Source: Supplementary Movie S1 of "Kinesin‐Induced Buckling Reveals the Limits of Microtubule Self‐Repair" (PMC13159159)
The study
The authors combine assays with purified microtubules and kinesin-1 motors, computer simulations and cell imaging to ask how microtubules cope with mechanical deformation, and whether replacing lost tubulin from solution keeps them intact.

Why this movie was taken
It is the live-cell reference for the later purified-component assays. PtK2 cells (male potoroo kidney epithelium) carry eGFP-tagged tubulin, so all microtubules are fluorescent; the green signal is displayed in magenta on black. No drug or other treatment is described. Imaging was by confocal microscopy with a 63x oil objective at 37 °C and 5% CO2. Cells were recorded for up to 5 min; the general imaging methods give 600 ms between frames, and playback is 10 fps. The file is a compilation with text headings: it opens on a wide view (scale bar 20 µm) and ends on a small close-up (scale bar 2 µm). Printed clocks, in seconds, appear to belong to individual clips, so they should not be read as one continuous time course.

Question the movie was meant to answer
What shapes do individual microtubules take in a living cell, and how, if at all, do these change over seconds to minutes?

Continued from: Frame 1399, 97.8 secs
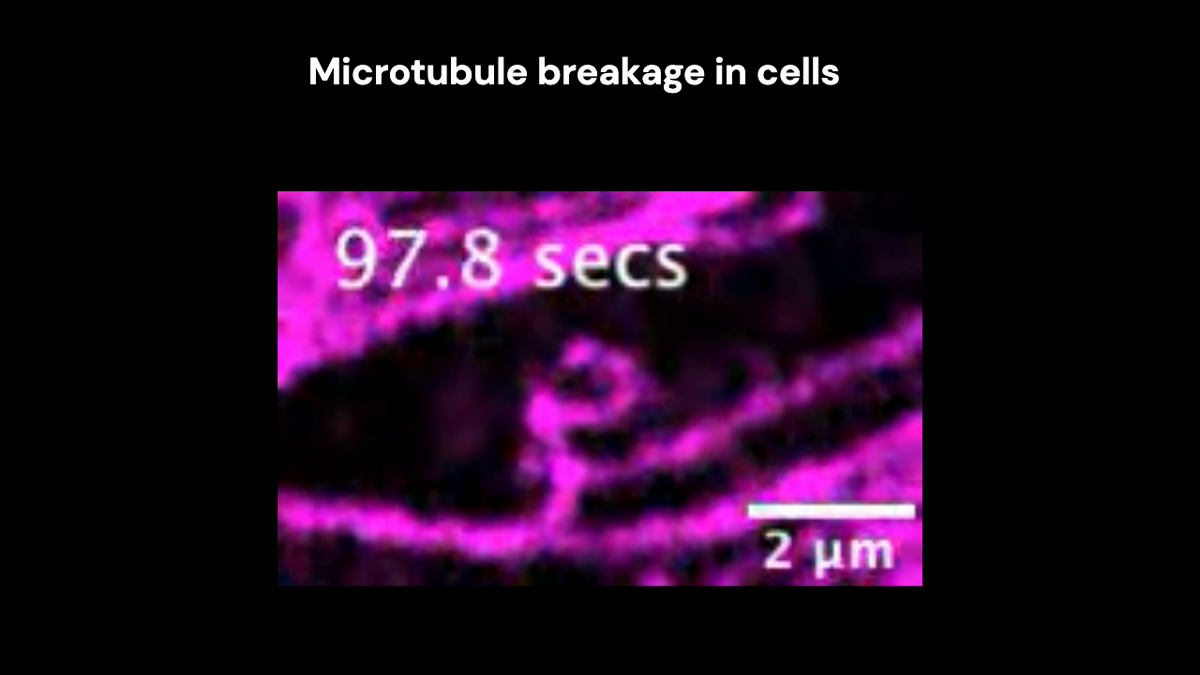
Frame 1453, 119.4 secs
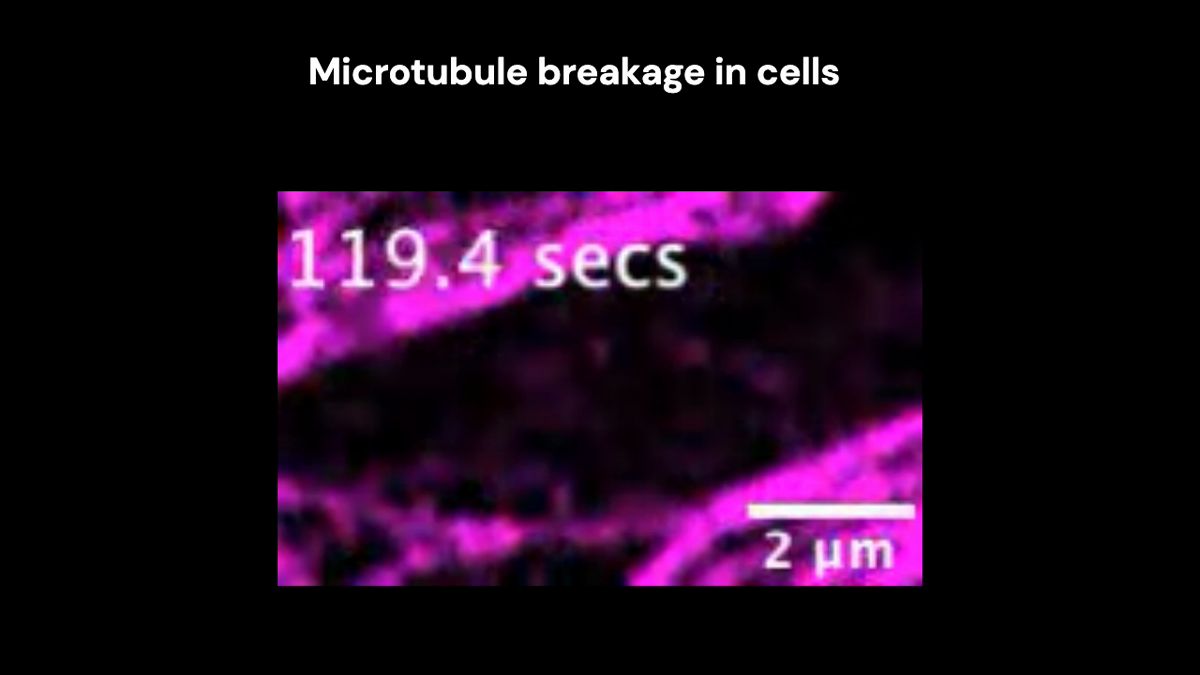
This looped microtubule is lost within about 20 s, most likely by breaking and then depolymerizing. By 101–103 s the ring is an open hook with an apparent free end, which favours a curled end over a closed loop and leaves an earlier break possible. At 104–105 s a gap separates the far limb from the stem, and the hook winds into a ring under 1 µm across.

The loss then runs from the hook toward the base: the ring shrinks at 106 s, only a patchy stem is left at 107 s, and a short stub at 109 s. About 4 µm vanishes in under 4 s, faster than usual shrinkage, so part of it may have sprung or drifted out of focus.

The far limb's end holds until about 110 s, then retreats the other way at about 0.5 µm/s and leaves the field by 117 s. That rate fits a depolymerizing, uncapped plus end. But one cut gives one plus and one minus end, and minus ends usually shrink little, so loss on both sides suggests an unprotected minus end or two microtubules meeting here. The base strand becomes patchy too, but neighbouring bundles stay bright, arguing against bleaching or general defocus. The exact severing moment remains uncaught.

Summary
Microtubules in this PtK2 cell form an array whose overall layout lasts while its polymers grow, shrink and bend. Over 0–413 s the centrosome-like focus and curved marginal arrays persist, but individual filaments rearrange; a focus shift or pause at 343–350 s interrupts this record. Motors, cytoplasmic flow or compressed growing ends probably supply the forces, while crosslinks and surrounding cytoplasm keep bends short and lasting.

The close-ups, each with its own clock, show different outcomes. One microtubule or thin bundle buckles by 30 s, lies low at 210–250 s, buckles again by 260 s and briefly at 360 s, and is nearly straight by 410 s. An arch stays bent through 118 s while a neighbour grows and then shrinks. Another microtubule gathers scattered waves into a loop by 62–65 s, coils further and persists to 195 s. Two others probably break: a folded one is drawn nearly straight before a gap opens at 45–46 s, and a loop disappears by 109 s, after which its far limb retreats out of view by 117 s.

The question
Individual microtubules take gentle curves, short waves, arches, hairpins, closed loops and coils. These shapes can form and deepen within tens of seconds, relax, recur, persist for minutes, or end in loss. The movie answers this clearly for buckling (first close-up, 0–30 and 200–410 s), persistence (arch, 0–118 s) and looping (0–195 s).

Breakage is answered only partly. A widening gap with a retreating end (45–49 s) and a lost loop with a retreating limb (101–117 s) fit severing followed by depolymerization. Yet gaps that closed within seconds, in this loop before its loss and in the coil, show that focus can mimic a break. Selected clips cannot show how common each outcome is. Tubulin fluorescence identifies neither the forces nor any lattice damage or repair.

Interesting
1. One site buckles repeatedly (to 70 s; 260–300 s; weakly at 360 s), and micrometres of slack enter and leave within tens of seconds. This could reflect lasting anchors or a softened lattice. I am fairly confident of the recurrence, but not of its cause. Volumetric imaging with labelled motors and crosslinkers, plus acute motor inhibition or actin disruption, would help separate these.

2. Similar curvature has different outcomes: with radii near 0.5 µm, the coil survives to 195 s while the S-turned-loop is lost by 109 s. Chance alone could do this: for taxol-stabilized microtubules gliding on kinesin, breaking is a random event whose rate rises exponentially with curvature, and fibroblast microtubules broke at radii near 0.7 µm on average (PMC9719553). Bending history, lattice state, associated proteins or severing enzymes might add to it. With one filament each this is only suggestive. Curvature and survival should be measured across many filaments, with and without katanin or spastin depletion.

3. Slack concentrates into one loop (0–86 s) while a neighbour stays nearly straight at the start, implying local force and perhaps crosslinked crossings. I am moderately confident of the loop, less so that it is a single filament. Sparse tubulin speckles would distinguish sliding from growth, EB3 would mark growing ends, and laser cuts would test whether crossings hold tension.

